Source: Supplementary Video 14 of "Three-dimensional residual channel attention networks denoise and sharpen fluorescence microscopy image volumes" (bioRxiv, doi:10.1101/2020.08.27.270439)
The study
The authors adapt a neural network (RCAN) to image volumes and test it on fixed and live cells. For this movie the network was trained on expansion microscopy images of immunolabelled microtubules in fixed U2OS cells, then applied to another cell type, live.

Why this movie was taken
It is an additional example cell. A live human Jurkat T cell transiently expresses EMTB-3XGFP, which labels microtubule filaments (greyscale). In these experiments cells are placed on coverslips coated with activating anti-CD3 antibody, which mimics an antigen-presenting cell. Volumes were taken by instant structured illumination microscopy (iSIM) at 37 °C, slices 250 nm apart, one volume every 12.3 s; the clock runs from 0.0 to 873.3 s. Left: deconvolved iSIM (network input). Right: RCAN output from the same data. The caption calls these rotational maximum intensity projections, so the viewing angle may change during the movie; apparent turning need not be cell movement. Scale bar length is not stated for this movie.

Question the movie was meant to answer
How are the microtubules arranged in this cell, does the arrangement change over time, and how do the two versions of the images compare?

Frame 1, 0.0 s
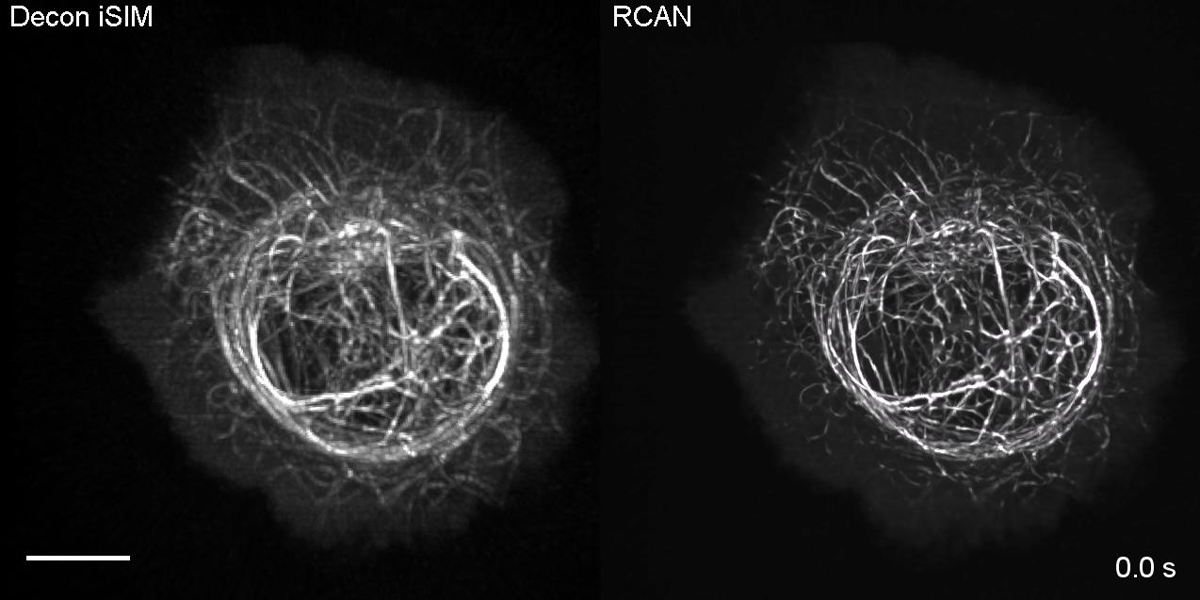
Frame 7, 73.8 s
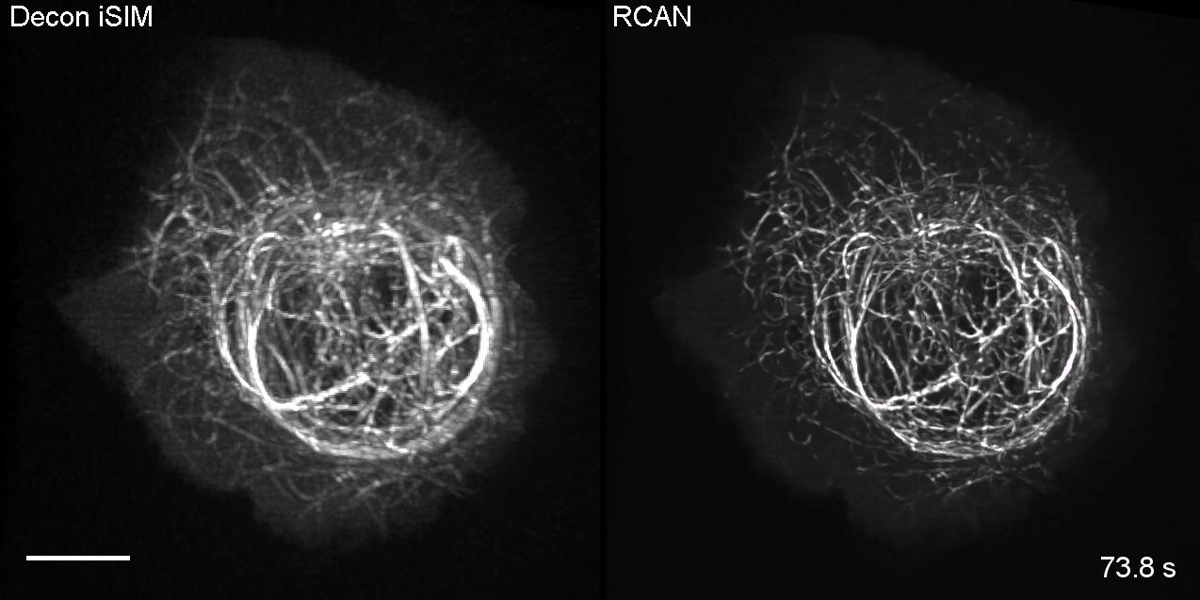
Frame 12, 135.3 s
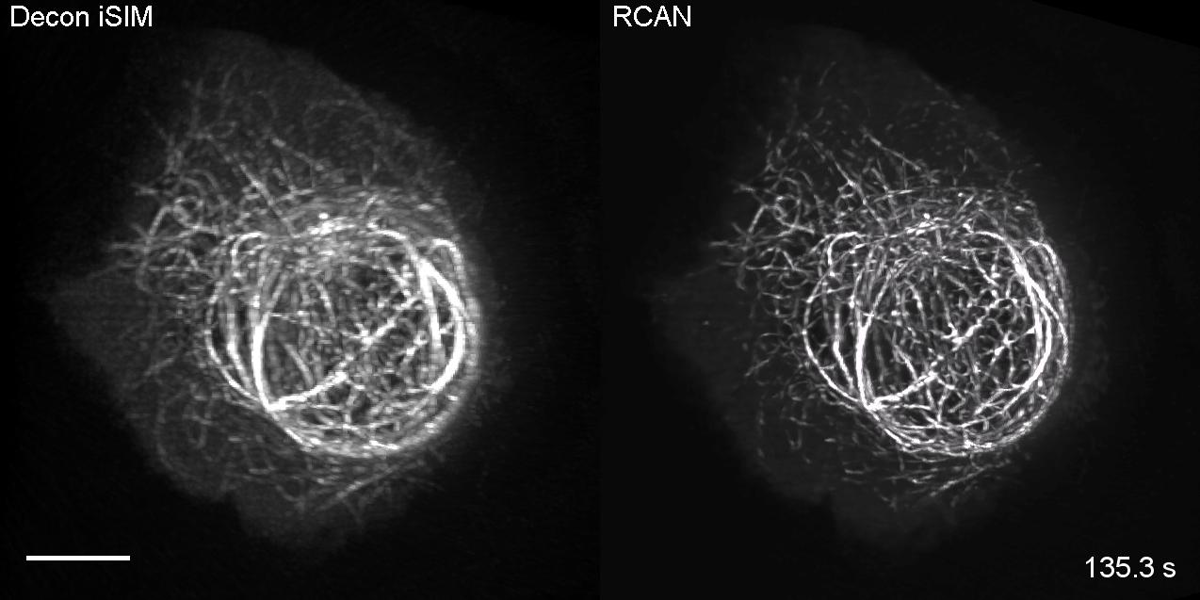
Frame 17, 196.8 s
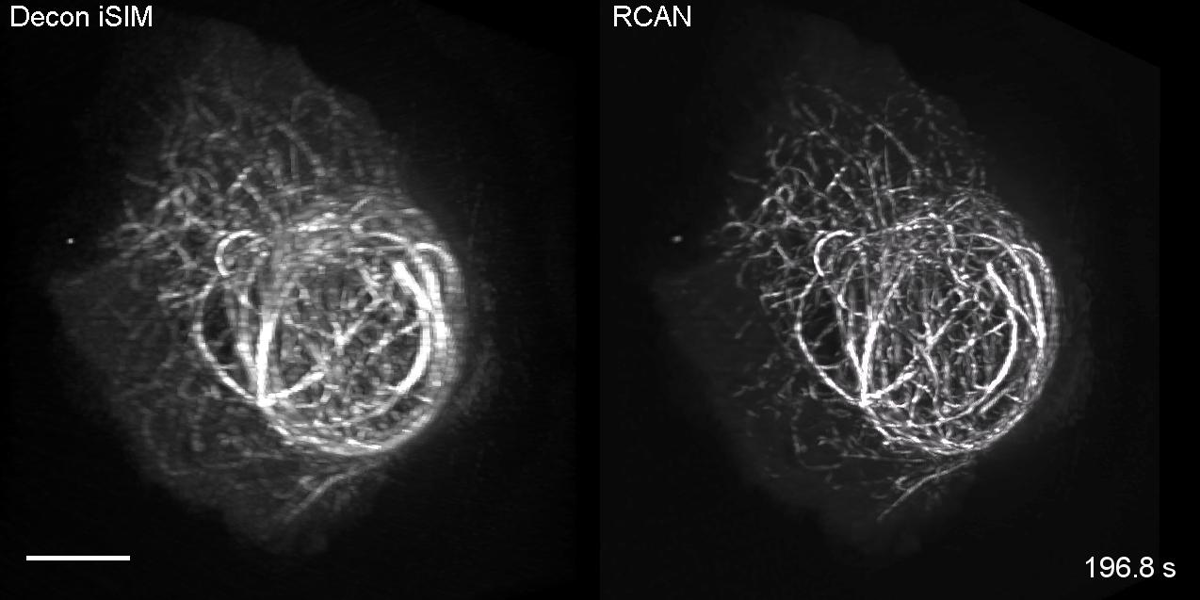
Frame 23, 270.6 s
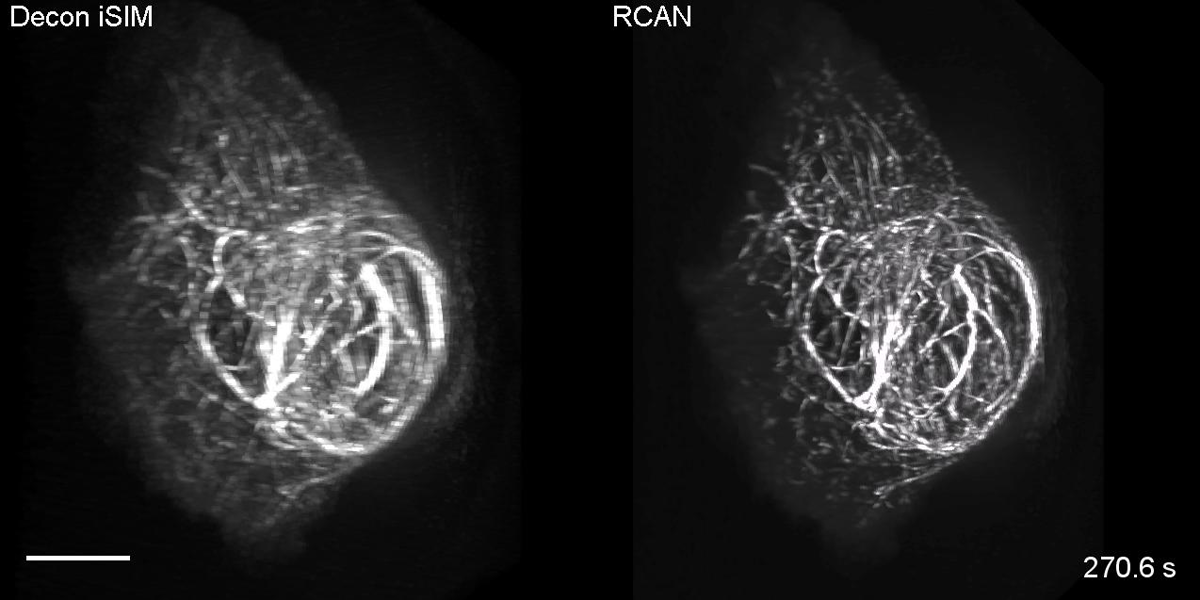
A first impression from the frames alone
A hazy, dense patch at the cage crest recurs all movie and is a second, untracked candidate for the microtubule-organising region. The notes followed the convergence near the inner hoop, but another site recurs. At 0.0 s a hazy patch of short bright pieces lies under the crest, with fine filaments descending from it. Near edge-on a dense patch lies at the upper side of the cage near the contact layer (about 517-566 s). At 811.8-873.3 s a fuzzy bright focus at the crest has fine filaments fanning into the interior. It adjoins the part of the lamella richest in microtubules, as a centrosome or Golgi-based nucleation region would. In activated T cells the centrosome is known to dock near the contact beside the nucleus. A crowded crossing of hoops, contact filaments and unresolved short pieces could look alike, and it is a guess that the patch is the same structure throughout.

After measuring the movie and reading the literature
Dense microtubule patch beside nucleus; organiser status unproven
In one live T cell, a dense, tangled patch of microtubules is seen at one edge of the presumed nuclear cage, near the glass, early and late in the movie, but the pictures do not show whether filaments start there or only cross there.

A T cell settling on an activating surface usually moves its centrosome, the main source of its microtubules, towards the contact. The first reader asked whether a hazy patch at the upper edge of the perinuclear cage could be that organiser. The decisive test, whether filament ends cluster there, needs the original volumes or a centrosome marker and could not be run. The substitute, a score for filaments radiating from a spot, did not favour the patch: in iSIM it ranked at or below the middle in 5 of 5 frames, while the inner-hoop site scored high in 4 of 5. Artificial asters planted at the patch were often missed, so this does not exclude a hidden centrosome.

What is seen, in one cell of one, is a dense patch. In 4 of 4 near face-on iSIM frames it is about as bright as, or brighter than, nearly all of the cage rim, with tangled texture. In RCAN it is not unusually bright and partly breaks into thin filaments. A blind search found a bright tangled spot near it in 4 of 6 volumes, but not at frame 64, only flanking it at frame 1, and other sites ranked as high. (That the cage surrounds the nucleus is inferred; there is no nuclear label.)

The content changes only every third frame, so parallax gives depth. Early on the patch lies on the contact side, about 20-24 px above the lamella whatever the model settings; late it is still on the contact side, but its height relative to the lamella depends on the settings. Early depth falls steadily from crest to contact filaments and is mixed inside the patch: a sloping sheet rather than a point.

"All movie" is not established. The 3D path joining the early and late patch is brighter than 94% of comparable paths, but near edge-on only 69%, and position is good to about 30 px. Early and late patches may differ.

My judgement (inference): overlapping sloping microtubules about 50%, centrosomal or Golgi region about 30%, different structures 15%, artefact 5%. Late filaments seeming to descend from the patch are judged by eye only.

The paper names no organiser in this cell and marks an approximate centrosome in another. Videos 12 and 13 cannot test a repeat. The nearest paper, PMC7817182, already describes microtubules embracing the nucleus and variable centrosome positions in Jurkat cells. Only the patch in this one cell is left, without a shown function. A caution: with about 25 distinct volumes under 72 time stamps, rates read from this clock may be wrong.

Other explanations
(1) The patch holds the centrosome or a peri-centrosomal/Golgi region: about 30%. For: contact side, beside the cage, next to the microtubule-rich lamella, recurs early and late, apparent late fanning. Against: spread over tens of pixels, no single focus, no radial excess, inner-hoop site scores higher in iSIM, not a top-six spot at frame 64; no marker. The radial test is weak, so not excluded.
(2) The organiser is at the inner hoop and the patch is secondary: compatible with the main explanation. For: hoop iSIM percentile 94-98 in 4 of 5 frames. Against: bundles crossing at different depths also score high, and dorsal bundles do lie over ventral filaments there.
(3) Different structures early and late at about the same place: about 15%. For: edge-on views do not separate it (percentile 69), missing at frame 64, position only good to about 30 px.
(4) Pure artefact of projection, deconvolution or RCAN: about 5%. Against: density seen in both panels and from opposite viewing sides.

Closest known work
Nearest: PMC7817182 (opened, passages), expansion microscopy of Jurkat cells on anti-CD3. The centrosome may be above, beside or below the nucleus; with an apical centrosome microtubules embrace the nucleus and touch the synapse laterally. Same: cell type, activating surface, cage-like arrays. Differs: fixed cells, and the centrosome was located as the brightest spot of the 3D rendering. Left as new: only that this one live cell has a dense contact-side patch at the cage edge, with no demonstrated function.
PMC2586653 (opened, passages): Jurkat on a stimulating substrate; centrosome taken as the point of microtubule convergence, usually the brightest, polarised if within 2 um of the substrate. Same criterion as the first reader's guess; here convergence is not shown.
PMC8966475 (opened, passages): microtubules denser at the contact centre in CTLs; different cells, TIRF of the contact.
PMC8863768 (not opened; abstract): B cells with the organising centre in a nuclear groove facing the synapse.

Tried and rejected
First aster vote: control failed (percentile cap zeroed the sparse control image). Second: planted asters had faint arms, so the controls were invalid. Third: controls fixed but detection erratic, so the negative is weak. Orthographic fit of rotation did not settle; replaced by a hand-set perspective model, then varied over 18 settings. Slab images smeared and could not separate filament ends. My earlier statement that the patch keeps almost the same position (within 10 px) was withdrawn: it depended on one model setting. Micrometre values not given because the scale bar length is not stated.

